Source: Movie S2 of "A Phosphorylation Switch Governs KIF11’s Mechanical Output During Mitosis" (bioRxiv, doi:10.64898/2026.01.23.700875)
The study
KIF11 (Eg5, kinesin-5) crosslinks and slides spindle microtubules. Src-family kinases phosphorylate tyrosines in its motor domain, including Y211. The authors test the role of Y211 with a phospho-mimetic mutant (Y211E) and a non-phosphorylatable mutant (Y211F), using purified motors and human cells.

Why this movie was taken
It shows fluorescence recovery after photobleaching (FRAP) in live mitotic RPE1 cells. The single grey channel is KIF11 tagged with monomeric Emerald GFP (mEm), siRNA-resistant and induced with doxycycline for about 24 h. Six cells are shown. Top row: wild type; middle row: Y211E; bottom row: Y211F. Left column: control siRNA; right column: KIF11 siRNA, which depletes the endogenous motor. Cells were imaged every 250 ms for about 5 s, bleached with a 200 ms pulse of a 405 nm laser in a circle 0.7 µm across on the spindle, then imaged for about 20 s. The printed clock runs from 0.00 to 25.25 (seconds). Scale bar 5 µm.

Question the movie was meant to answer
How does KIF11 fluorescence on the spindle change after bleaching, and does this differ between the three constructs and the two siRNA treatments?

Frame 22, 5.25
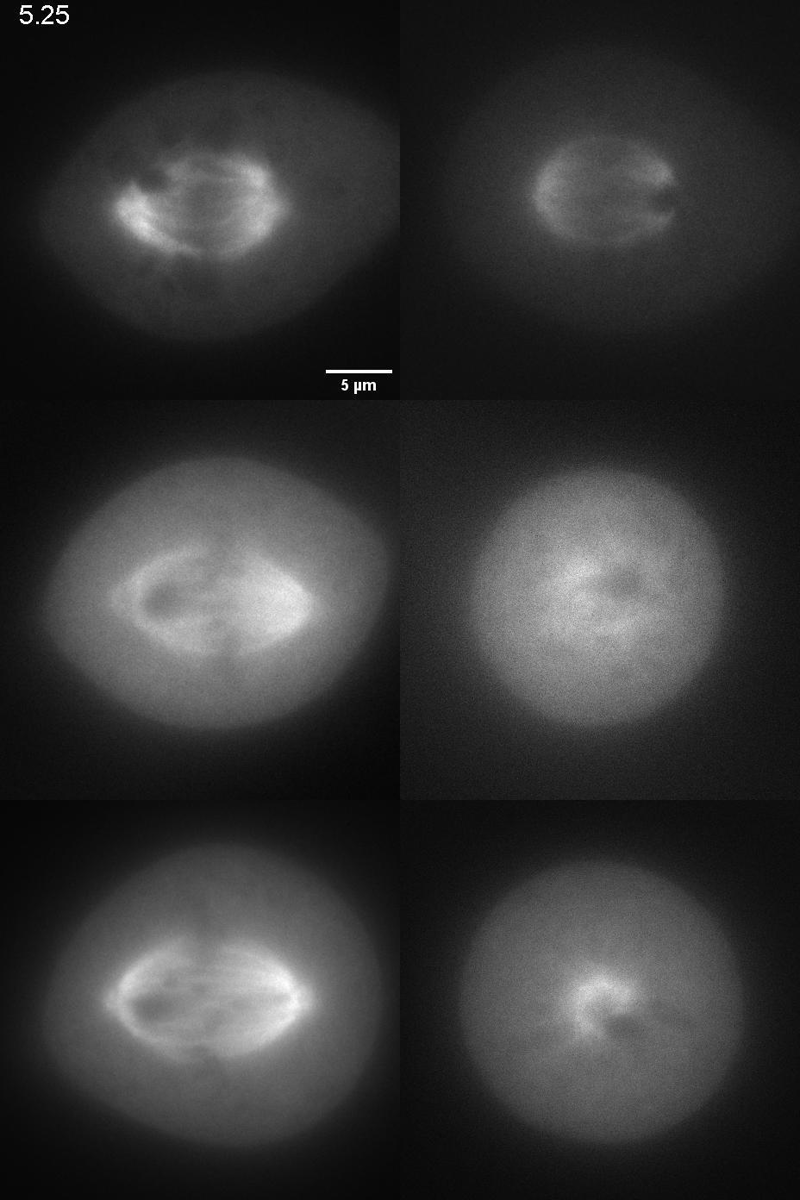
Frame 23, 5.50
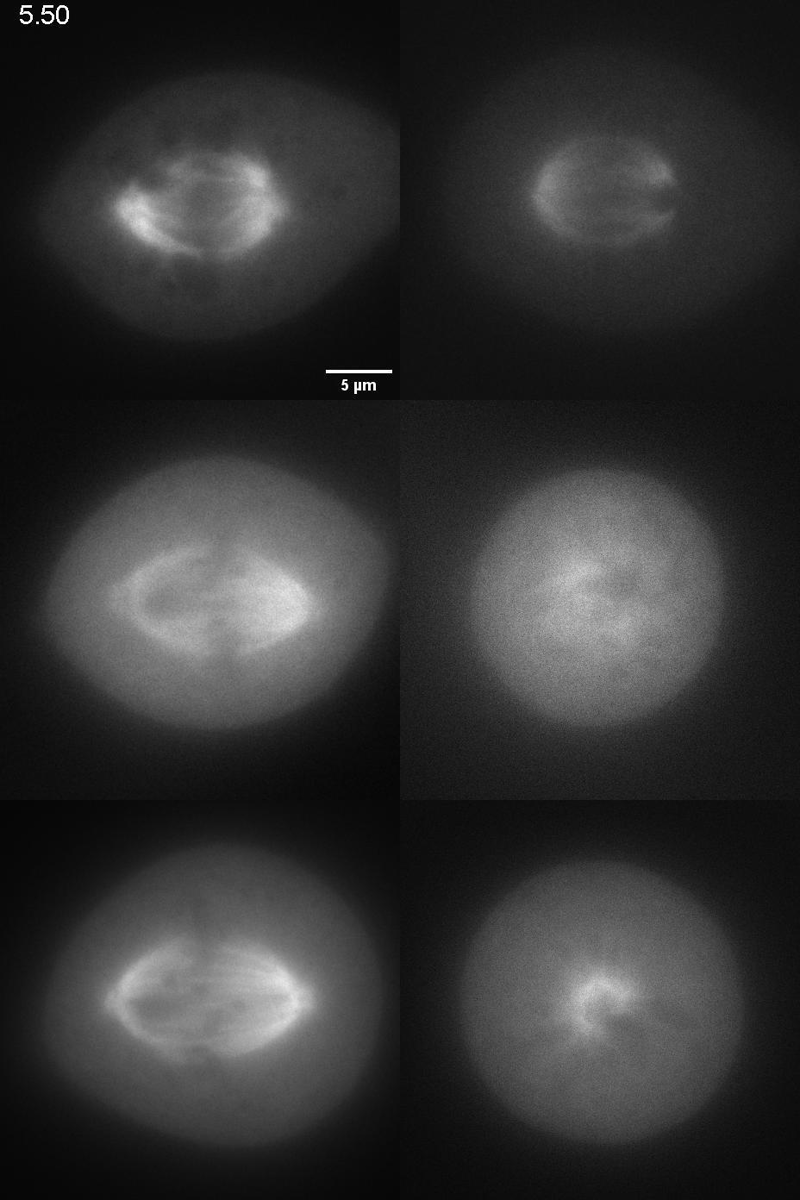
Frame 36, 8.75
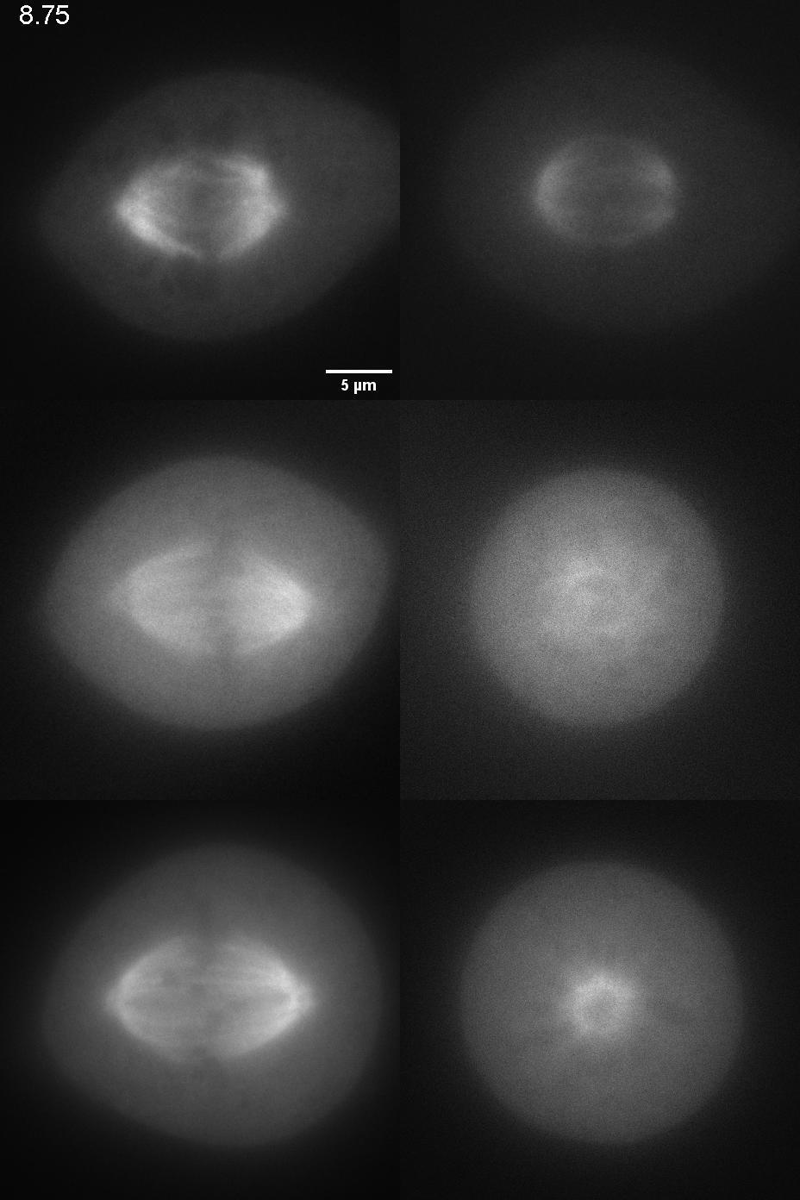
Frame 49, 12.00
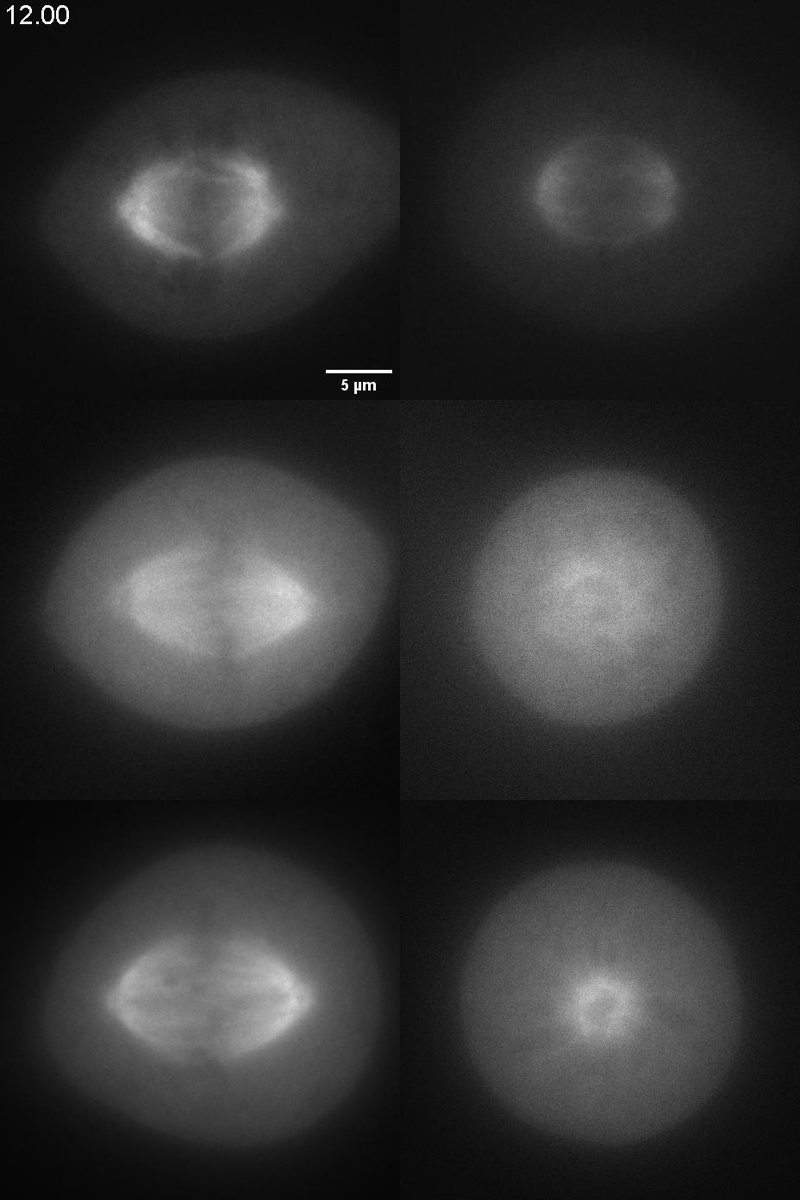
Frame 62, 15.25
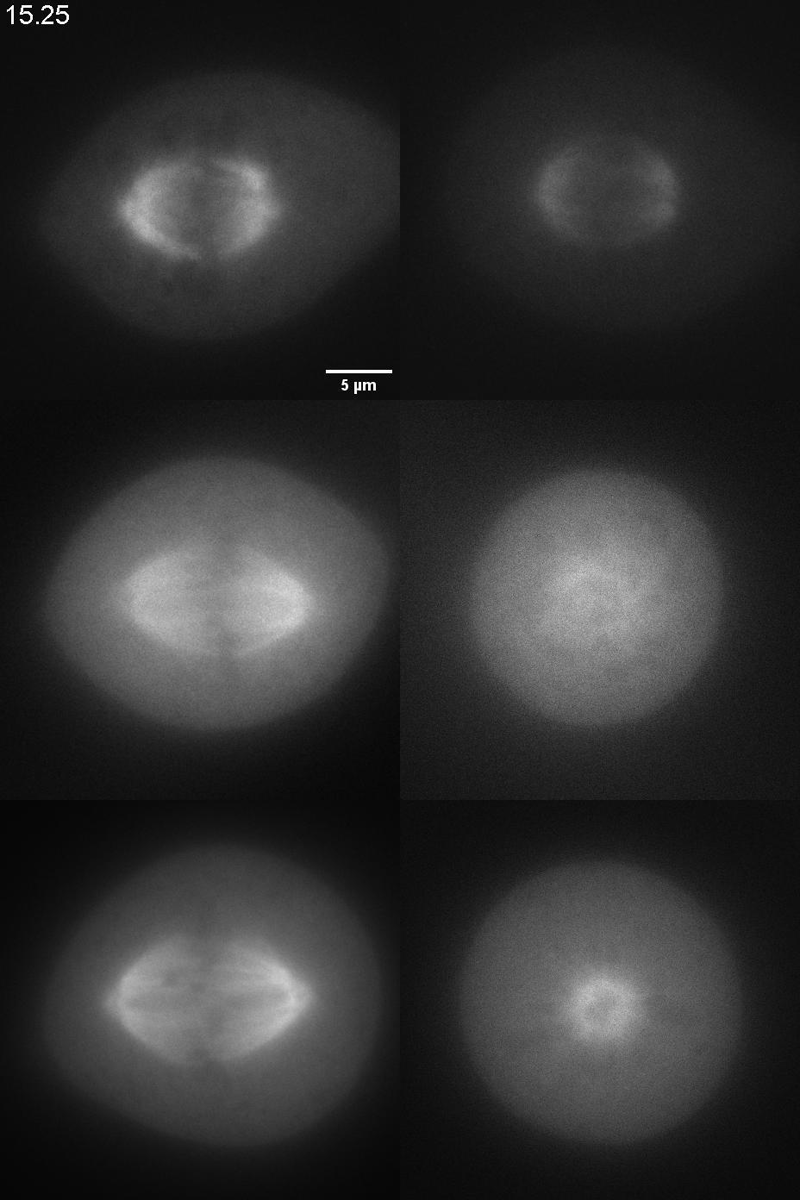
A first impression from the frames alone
Bleached Y211E spreads through its own half-spindle and appears to stop at the equator. Seen: the compact hole lengthens along the spindle within about 1 s. It becomes a broad dim zone filling one half and ending near the equatorial dark band. By the notes' measurements that half is about 13% dimmer relative to the other at 8.75 s and 7% at the end. Known: kinesin-5 can diffuse along microtubules in vitro, and released motors can rebind nearby. Inference: exchange may be two-step, with fast sharing inside a half-spindle and slower mixing with the cytoplasm and the other half. A one-patch exponential would then mix local spreading with unbinding. A chromosome plate, sparse bridging microtubules, or spindle tilt could set the apparent border.

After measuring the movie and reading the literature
Bleached motor spreads without a proven half-spindle border
After a laser bleaches a spot of the spindle motor KIF11, the dark patch at first widens about as much across the spindle as along it and nearby cytoplasm dims too, in four of four two-poled cells, while a sharp stop at the spindle middle was seen in only one cell and may partly come from a small shift of a dark band there.

First, what could not be tested: there is one bipolar Y211E cell, one focal plane, no DNA marker, and Movie S1 contains no bleaching. The cause of any equatorial border is therefore untested.

KIF11 binds spindle microtubules transiently, so a bleached spot should refill from cytoplasm and neighbouring fibres. The question was whether Y211E shows fast sharing inside one half-spindle that stops at the equator.

The half-to-half imbalance is real. It was absent before the pulse; the bleached half was 19% dimmer at frame 23, 12% at 8.75 s and 7% at the end. A comparable deficit is present in 4 of 4 bipolar cells, so it is not particular to Y211E.

A half-spindle compartment is not favoured. In the first second the hole did not lengthen appreciably faster along the spindle in any of 4 bipolar cells. Cytoplasm on the bleached side dimmed by 4-5% relative to the other side in 4 of 4. A simulation in which motors diffuse and rebind, without a border, gives the whole step in Y211F and two thirds of it in Y211E.

Some measurements go the other way. After about 3 s the dim zone becomes longer than wide, 128 by 86 pixels in Y211E by frames 59-66 and 120 by 68 in Y211F; the cells are elongated too, and this was not simulated. The unbleached Y211E half lost only about 2% relative to its cytoplasm.

The sharp edge appears in 1 of 2 metaphase-like cells tested, mainly in the lower flank, on a dark equatorial band that is presumably chromosomes. Dividing post-bleach by pre-bleach images turns a shift of that band into a false step; a simulated 3-pixel shift gave 0.027. Letting the band move fits two lower sub-bands better than a fixed step, but in y 225-245 and y 190-205 the preference changes with time and a step of about 0.04 remains, against 0.037 before bleaching. Adding a barrier improved the simulations by only 1-2%. Band movement is plausible but not proven, and a weak obstacle is not excluded.

A methodological caution survives: the hole is over 4 um wide against a 0.7 um measured circle, so the recovery curve may mix diffusion with unbinding. The paper gives single-ROI half times with an opposite-end reference and does not discuss spreading in the passages read. That FRAP can be diffusion-limited, with binding rates not identifiable, is established; bleached and unbleached half-spindles have been compared for HURP.

Verdict: a real half-spindle deficit with a probable ordinary explanation; the equatorial stop is not established.

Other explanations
1. Chromosome plate as a partial diffusion obstacle, about 25% as a contributor. For: a blind scan put the best barrier at x = 230, on the dark band; the lower-flank step grew from 0.072 at frame 23 to 0.102 at frames 34-38; a residual step of about 0.04 persists in y 225-245 and in y 190-205 at frames 37-44. Against: rms improves only from 0.01656 to 0.01626 and 0.01897 to 0.01882; no excess step in the upper flank or in Y211F; a band shift of 3 px alone gives 0.027.
2. Fast sharing along microtubules inside a half-spindle (the reader's two-step idea), about 15%. For: later axial elongation; added bound mobility improves Y211F (0.01770 to 0.01628 axial, but 0.01616 isotropic, so direction is unresolved). Against: early widening not axial in 4 of 4; cytoplasm dims in 4 of 4; almost no gain in Y211E (0.01897 to 0.01884).
3. Initial bleach halo, contributory: the deficit near the equator is already there at frame 23, but next to the band it deepens from 0.968 to 0.907 (partly acquisition bleaching).
4. Imbalance before the pulse, or whole-cell drift: excluded.
5. Spindle tilt or out-of-focus haze: cannot be excluded in a single plane.

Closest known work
Nearest opened: PMC8205911, two-species reaction-diffusion FRAP theory. Same: recovery can be governed by effective diffusion, where separate on and off rates are not identifiable. Differs: theory, no spindle passage found.
PMC10361663 (opened): HURP in HeLa, half-spindle bleach with bleached, unbleached and chromosome-zone readouts, t1/2 about 22 s. Differs: another, slower protein, whole half bleached.
What is left as new: only the same kind of behaviour for KIF11 in 4 bipolar cells of one movie.
PMC2592692 (opened): Xenopus Eg5-GFP; no FRAP passage found. PMC5431654 and PMC7462862 (opened): Eg5 regulation; no FRAP match. PMC5333183 (search only): tubulin spindle FRAP theory.
Recalled, not tested: a Drosophila KLP61F FRAP study of bound and freely diffusing kinesin-5, and a mammalian Eg5, dynein and TPX2 study; searches 21, 22 and 28 did not return them.

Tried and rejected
Faster early axial spread (0 of 4). Equatorial barrier in two simulation types (1-2% gain). The first barrier fit was discarded because the optimiser did not move the parameters. Fixed step versus moving band: mixed, not decisive. Whole-cell drift and pre-pulse imbalance excluded. Wild-type cells not used for the edge test: the bleach was at or near a pole, and the WT control unbleached half faded relative to its cytoplasm (to 0.778). Tests needed but impossible here: DNA marker, z-stack, bleaches at other positions, more Y211E bipolar cells.

